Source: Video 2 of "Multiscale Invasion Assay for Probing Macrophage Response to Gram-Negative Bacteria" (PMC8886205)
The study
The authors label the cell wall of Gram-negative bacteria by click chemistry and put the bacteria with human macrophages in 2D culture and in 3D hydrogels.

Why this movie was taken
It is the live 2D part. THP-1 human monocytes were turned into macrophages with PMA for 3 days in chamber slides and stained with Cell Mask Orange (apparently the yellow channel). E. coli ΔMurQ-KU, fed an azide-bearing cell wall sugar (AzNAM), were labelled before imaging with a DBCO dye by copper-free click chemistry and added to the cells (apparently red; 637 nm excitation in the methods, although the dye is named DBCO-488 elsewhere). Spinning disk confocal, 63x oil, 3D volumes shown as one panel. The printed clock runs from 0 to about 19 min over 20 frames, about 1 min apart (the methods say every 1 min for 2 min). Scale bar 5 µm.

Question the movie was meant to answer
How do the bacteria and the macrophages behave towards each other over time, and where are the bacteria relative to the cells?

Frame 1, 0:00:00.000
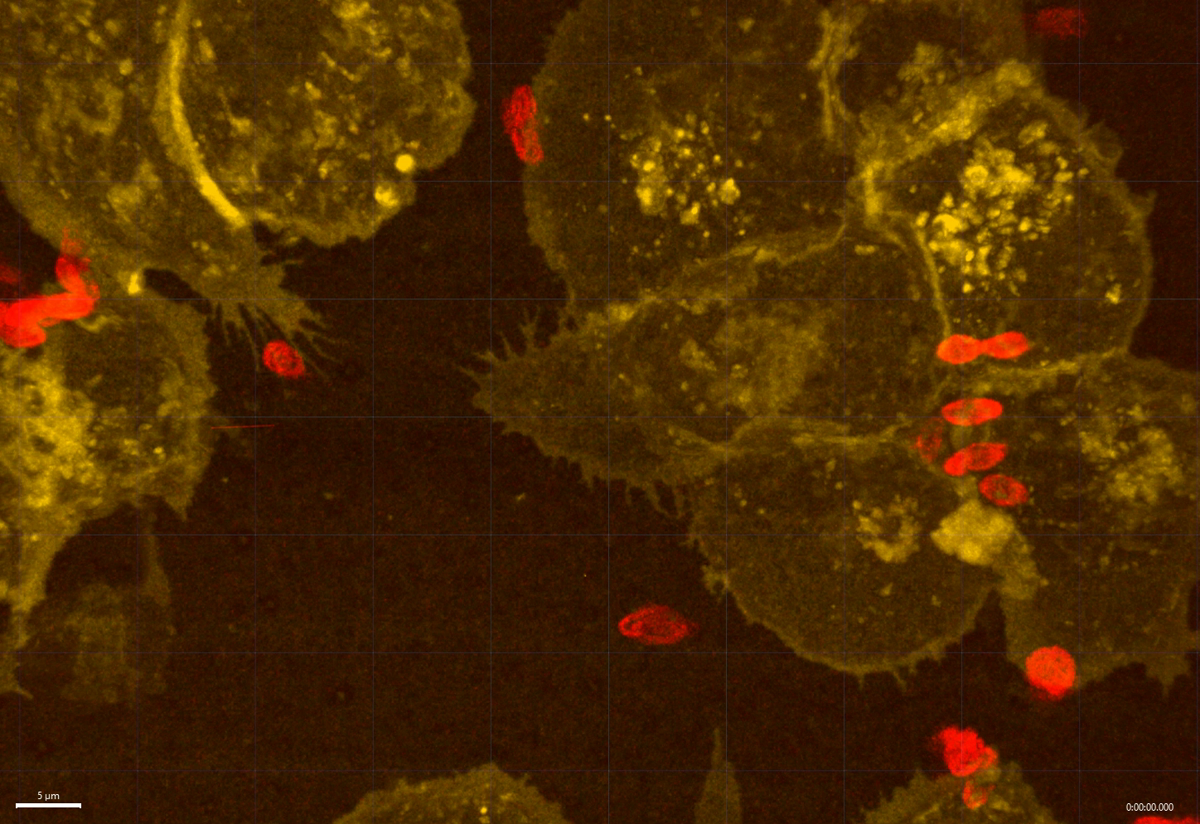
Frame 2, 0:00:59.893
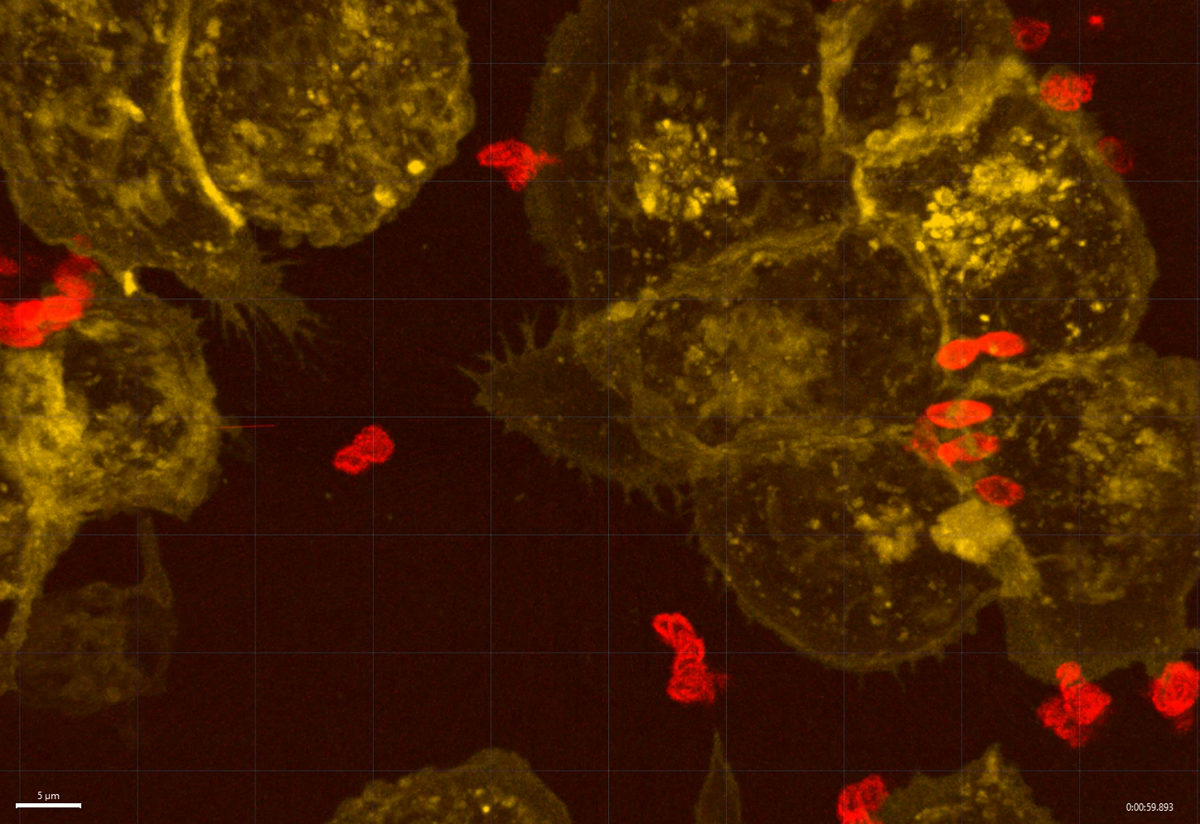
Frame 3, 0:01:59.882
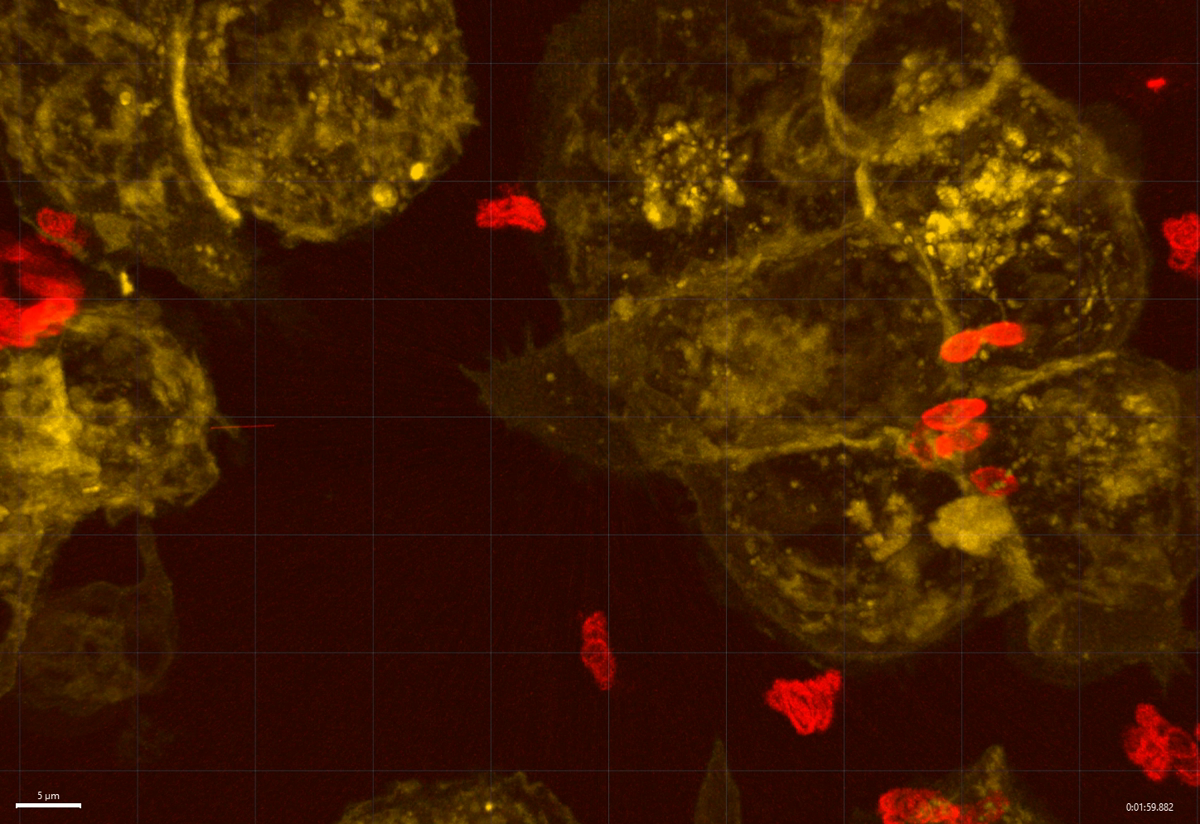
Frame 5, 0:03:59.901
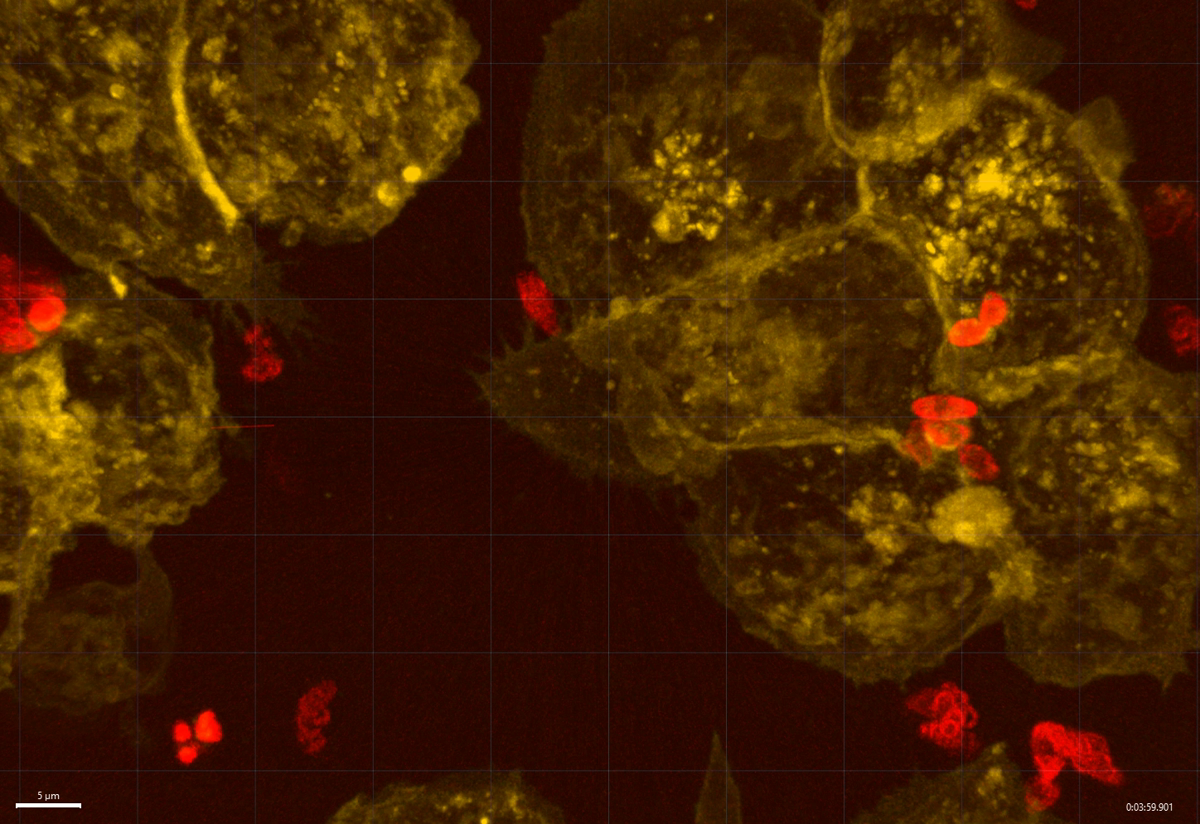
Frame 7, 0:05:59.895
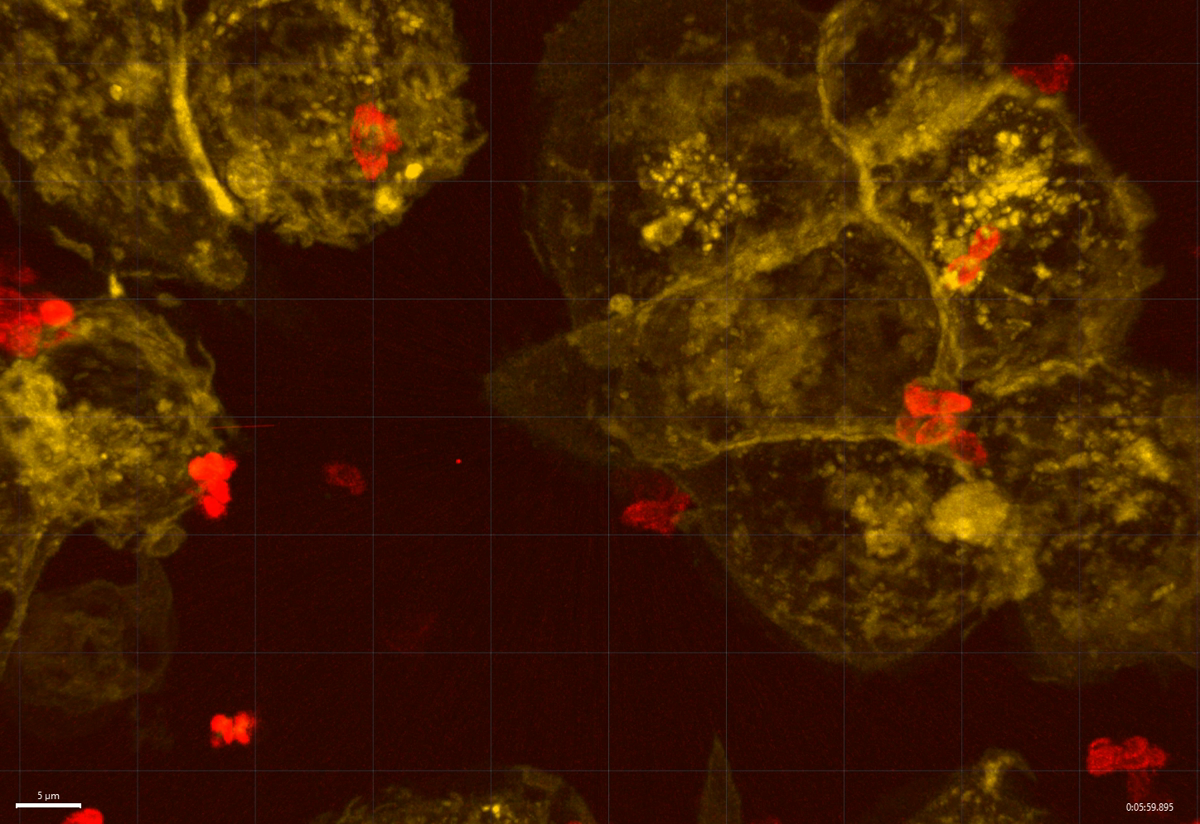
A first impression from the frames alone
Neighbouring bacteria at one macrophage junction take three different routes. Seen: the bacteria start in one column. The end-to-end pair moves into the upper right macrophage's vesicle cluster (frames 5-7). The upper remaining bacteria shift into the central macrophage's outline and string out along its border by frames 19-20. The lowest stays and gains a CellMask rim. Inference: one trapping site can feed separate host cells and several outcomes, including enclosure without inward transport. Whether each bacterium is sealed inside is not shown.

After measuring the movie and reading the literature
Clustered bacteria end up over different neighbouring macrophages
Six E. coli lined up where human macrophages meet separate within 19 minutes: a joined pair moves to one cell's vesicle cluster, three shift over a second cell, and one stays near the border and later shows a membrane outline, but the flat view cannot show which are inside a cell.

Whether any of these bacteria is inside a macrophage cannot be tested in this projection: there is no z section and no outside-only label. What can be tested is where they go.

Macrophages growing in contact share borders, and a bacterium landing there touches more than one possible host. At one such junction, six E. coli start in a column and part in three ways. The joined pair waits about four minutes over the edge of the upper-right macrophage, jumps 3.7 µm in one minute and parks among bright vesicles. This resembles the inward transport of a new phagosome, known to vary in speed. The three middle rods slide at about 0.34 µm/min across the membrane border: 42% of their area lies right of it in frame 3 and none from frame 10. They end strung out over the central macrophage. The lowest rod does not stay put. It moves about 5 µm up and mostly back, and twice lies on the border line, so its host is uncertain.

The late membrane outline around that lowest rod is visible and exceeds randomly placed masks in frames 16-20, least clearly in 18. None of 83 measurements on bacteria over dark background reaches its weakest value. Against it, 9 of 56 measurements near cells do, eight of them from the pair amid bright vesicles, and the outline covers only 7-9 of 12 sectors. It may be a phagosome or just neighbouring membrane; sealing is not shown.

The claim that one trapping site feeds several hosts is weakened by the counts. Only one of three groups, three of six rods, crosses a border. The pair began over the cell where it finished. Video1 is the wide view of the same recording, not a replicate; at its second junction about one of eight rods appears to cross and most keep their side.

Fading cannot be read as digestion, since an extracellular rod fades too and brightness steps at frame 10.

The simplest account is that each macrophage handles what touches its membrane, at its own pace. Fast and slow uptake and independent bacterial fates are already described. Surface sliding is an equal rival for the middle group. The source paper reports engulfment within five minutes and shows bacteria inside a macrophage in Figure 5A, without following individuals in the parts I read. I judge this a modest new case of known behaviour, from essentially one junction. Orthogonal sections of the original stacks would decide host and enclosure.

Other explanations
(1) Surface or cleft movement. For: the middle three slide slowly (about 0.34 µm/min) along and across a border as a gap opens; no z view. Against: the pair's 3.7 µm step into the vesicle cluster. About 30% for all groups; about 50% for the middle three alone. 
(2) A shared trapping site sorting bacteria to different cells. For: the middle three cross the fitted border (0.42 right of it in frame 3 to 0.00 by frame 10), and 1 of about 8 rods at the second junction appears to cross. Against: the pair starts over its final host, the lowest does not clearly change host, and most rods at the second junction keep their side. About 7-10%. 
(3) Rim as projection: bacterium beside the border and bright mass, or tilted. For: footprint shrinks as the rim appears; it returns to the border line by frame 20; 9 of 56 object-frames near cells give similar scores. Against: 0 of 83 background object-frames do; at frame 16 the outline stands clear of the mass. About 40%. 
(4) Drift or refocus: excluded as the cause of three directions; the frame-10 step may affect intensity and the lowest's 18 px jump. About 5%.

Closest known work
Nearest, PMC10478088 (opened passages): live, single-bacterium imaging of Listeria in RAW 264.7 macrophages; fates differ and are independent even within one host, and adherence falls with number of neighbours. Same: differing fates of individual bacteria. Differs: hours, replication as fate, no junction tracking. Left as new: only the projected paths of 6 E. coli at one macrophage junction, including a border crossing by 3. 
PMC9512794 (opened passages): single phagosomes move inward at variable speed. Same: an inward run. Differs: engineered particles, no junction. 
PMC7948798 (opened passages): rapid cups (2-3 min) versus slow sinking (10-25 min), CellMask Orange. Differs: opsonised red cells. 
PMC5411481 (opened passages): NAM-labelled E. coli in J774 cells, fixed. 
PMC11410268 (opened passages): E. coli shape and size in engulfment, CellMask Orange used with THP-1; no junction fates. 
PMC3791455 (title and opening only): macrophages lift surface-bound E. coli.

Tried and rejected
Red fading as enclosure or wall breakdown: rejected (extracellular rod fades too, saturated control, brightness step). Video1 as an independent repeat: rejected, same field. Rim as random texture: unlikely by shifted masks and 0 of 83 background object-frames; but rim as proof of enclosure also rejected, since 9 of 56 object-frames near cells score as high and the sector test is not clean. Lowest bacterium firmly in the lower-right cell, as I first read it: withdrawn, it sits on the fitted border at frames 8-9 and 20. Frame 1-2 border fractions not relied on (weak border peak). Drift: rejected. Searches for bacteria shared between neighbouring macrophages found no match, limited to titles and abstracts.

